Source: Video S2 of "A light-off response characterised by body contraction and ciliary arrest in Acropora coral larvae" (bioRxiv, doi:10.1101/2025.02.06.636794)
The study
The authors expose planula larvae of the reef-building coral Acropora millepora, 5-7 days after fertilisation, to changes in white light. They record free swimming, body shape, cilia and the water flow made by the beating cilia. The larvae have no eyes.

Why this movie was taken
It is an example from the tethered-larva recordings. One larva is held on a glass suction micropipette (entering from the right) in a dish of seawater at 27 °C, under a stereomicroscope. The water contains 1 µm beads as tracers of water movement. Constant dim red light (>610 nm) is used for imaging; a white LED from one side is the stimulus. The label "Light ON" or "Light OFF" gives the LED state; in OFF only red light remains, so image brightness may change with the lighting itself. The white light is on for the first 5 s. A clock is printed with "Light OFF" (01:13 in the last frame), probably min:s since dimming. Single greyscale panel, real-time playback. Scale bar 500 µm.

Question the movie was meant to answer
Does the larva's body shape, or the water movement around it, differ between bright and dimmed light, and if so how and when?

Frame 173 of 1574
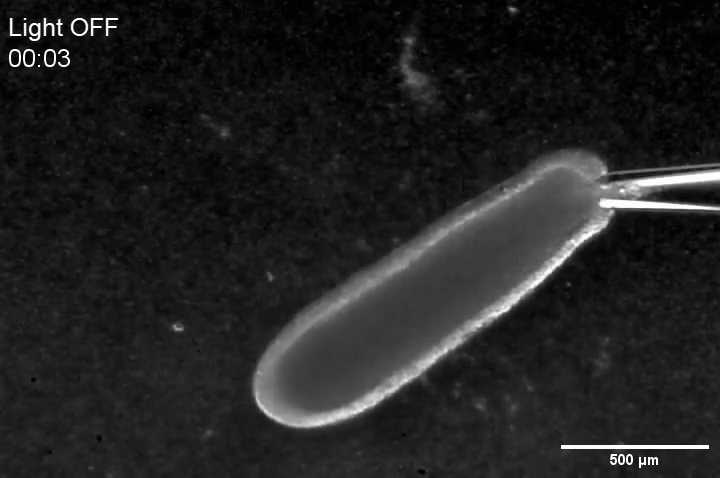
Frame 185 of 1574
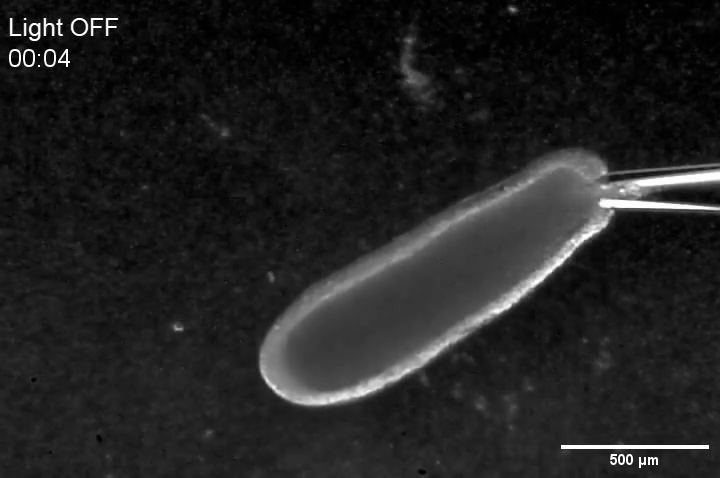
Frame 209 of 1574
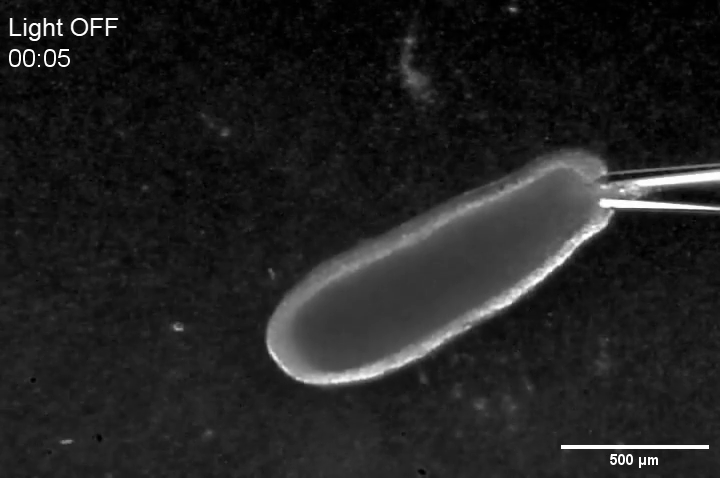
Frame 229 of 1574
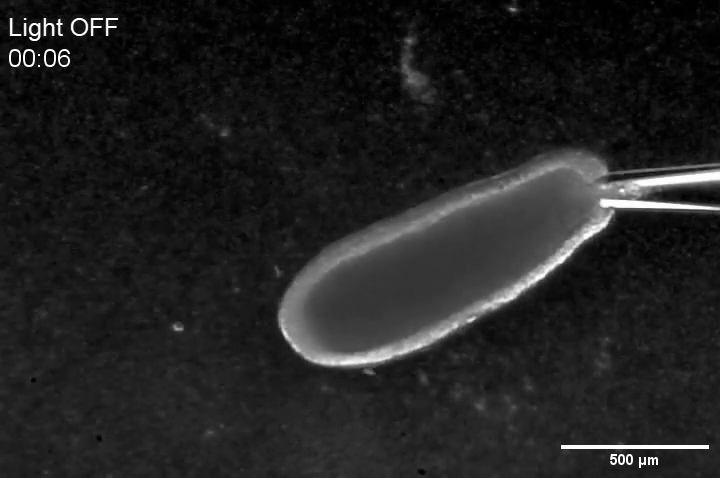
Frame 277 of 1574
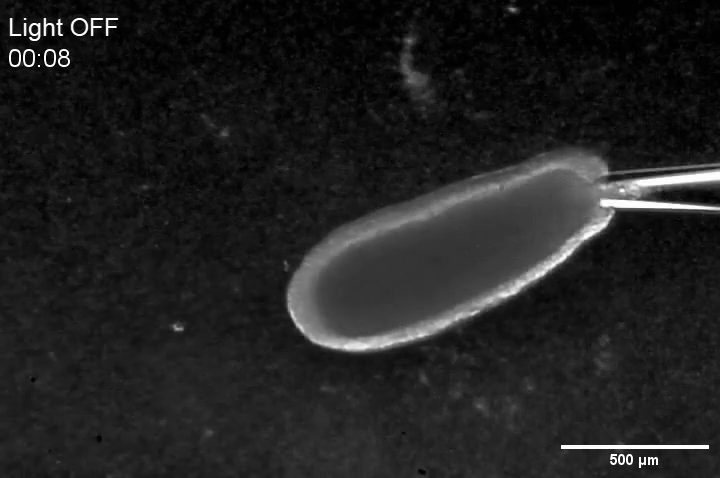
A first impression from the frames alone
An eyeless planula contracts to about half its length after dimming and holds the rounded form. Seen: the larva keeps its elongated lit shape (about 1.4 by 0.4 mm) for about 2.6 s after dimming. It then bends, shortens over tens of seconds to about 0.7 by 0.6 mm, and does not recover by 73 s. Established: Acropora larvae slow or stop swimming after light drops (PMC7572417), so a second effector that reshapes the body goes beyond a swimming response. Inference: dispersed photoreception probably recruits contractile epithelial cells around the body. Rounding together with loss of thrust could change passive sinking or rising, or the larva's response to shade. One larva without a constant-light control does not prove that light is the cause.

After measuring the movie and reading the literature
Coral larva rounds up after the light dims
About three seconds after bright light is dimmed, an eyeless coral larva starts to shorten in several pulls and ends up as a near-ball half as long; this is real and linked to light, and it is the main result of the paper the movie comes from.

The larva really does round up. Through five seconds of white light it stays 1499 by 419 um, with its far end steady to under a micrometre (SD). About 3.0 s after dimming it begins to shorten and swing toward the pipette axis; by 35 s it is 752 um long and at 73 s it is 723 by 607 um, 48% of its lit length. The switch itself changes measured area by 2%, so lighting does not explain a 36% fall that starts seconds later. The body widens as it shortens, which argues against simple tilting. Shortening comes in bouts near 4, 6, 13 and 19 s.

What cannot be shown from the movies comes first: there is no sham switch, muscle inhibitor or wavelength test of contraction, so effector and photoreceptor remain inference. Light as trigger rests on repeats. Shortening followed 7 of 7 dimmings in the three movies measured: one here, five in Video S6 (two larvae), one in Video S3. In S6 dark minima were 17-46% below the start of each dark period, against at most 6% loss within any lit period (one start corrected). The stronger larva held its length through 87 s of constant light before its first dimming.

Some measurements cut the other way. In 3 of 5 lit periods of S6 there was slight shortening (about 3-6%), and the 2022 larva had already begun to shorten before its second dimming. The same larva began to lengthen again in the dark, so 'holds the rounded form' is true only of the 73 s shown here. The authors also report eventual re-elongation in darkness and one larva with a very weak response.

In Video S3 flow falls before most of the shortening, so passive rounding after ciliary arrest is not fully excluded. In the main movie bead streaks remain while the body shortens (qualitative), which speaks against it. Fig. 4 shows arrest at 4 s in one larva and over 40 s in another, so ciliary timing varies.

None of this is new relative to the source. Title, abstract, Results, Fig. 5 and the legend of this very movie report contraction to a round ball; Fig. 5C appears to show this larva. Delay, discrete contraction events, buoyancy and shade are discussed there too. The published version, PMC13245902, calls it the first report in coral larvae. The earlier A. tenuis paper covers swimming; I found no rounding in the passages searched. The first reader correctly rediscovered the paper's headline result.

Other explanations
1. Pipette suction or handling as whole cause: about 0.03. Suction is present in both light states, yet length cycles with light. It may shape the bend or size of response.
2. Threshold or brightness artefact: excluded in the main movie; 2% step at the switch against a 36% fall starting 3 s later.
3. Tilting out of focus: not the main cause; width grows 419 to 607 um and estimated volume is largely kept. A part is possible.
4. Spontaneous contraction coinciding with dimming: about 0.02. It does occur on a small scale in light (up to 6%), but the large falls came in 7 of 7 dark periods.
5. Passive rounding because cilia stop: about 0.1, not excluded. In Video S3 flow falls before most of the shortening, which fits this rival. Against it: bead streaks persist in the main movie while the body shortens (qualitative, 1 larva), and shortening is pulsed. The needed test (contraction without ciliary arrest) was not found.

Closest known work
Nearest: the source preprint 10.1101/2025.02.06.636794 (opened) and its published version PMC13245902, J Exp Biol 2026 (opened in passages): same finding, same experiment; calls itself the first report of body rounding and ciliary arrest on dimming in coral larvae. What is left as new: nothing of substance, only bout timing in one larva.
PMC7572417 (A. tenuis step-down response; opened in passages): same trigger and loss of swimming; shape-word searches found only methods uses, no rounding. Not read in full.
PMC13499137 (Nematostella planulae; opened in passages): nerve-dependent muscular shape change tied to swimming, and cites drastic contraction to stimuli; another species, no dimming-induced rounding in the passages read.
PMC3515558, PMC9884665 (Acropora opsins) and PMC5904973 (Platynereis shadow reflex): abstracts only.

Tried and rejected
- Expelled-fluid claim: rejected; weak or unrepeated in S6.
- My first S6 timing of the second 2022 dark period was wrong: the body covered the label, so the detector put the switch at frame 524. The label changes between frames 511 and 513, and it stays dark to the end. The 3 s latency for that event and the apparent relighting at frame 592 are withdrawn.
- Bead decorrelation in the main movie: regions disagreed, no calibration; used only as streak pictures.
- First S3 silhouette script printed nothing; redone, but that mask includes pipette and colour bar, so only the timing of its height change is used.
- Videos S1, S4, S5, S7 not opened: not whole tethered body shape.

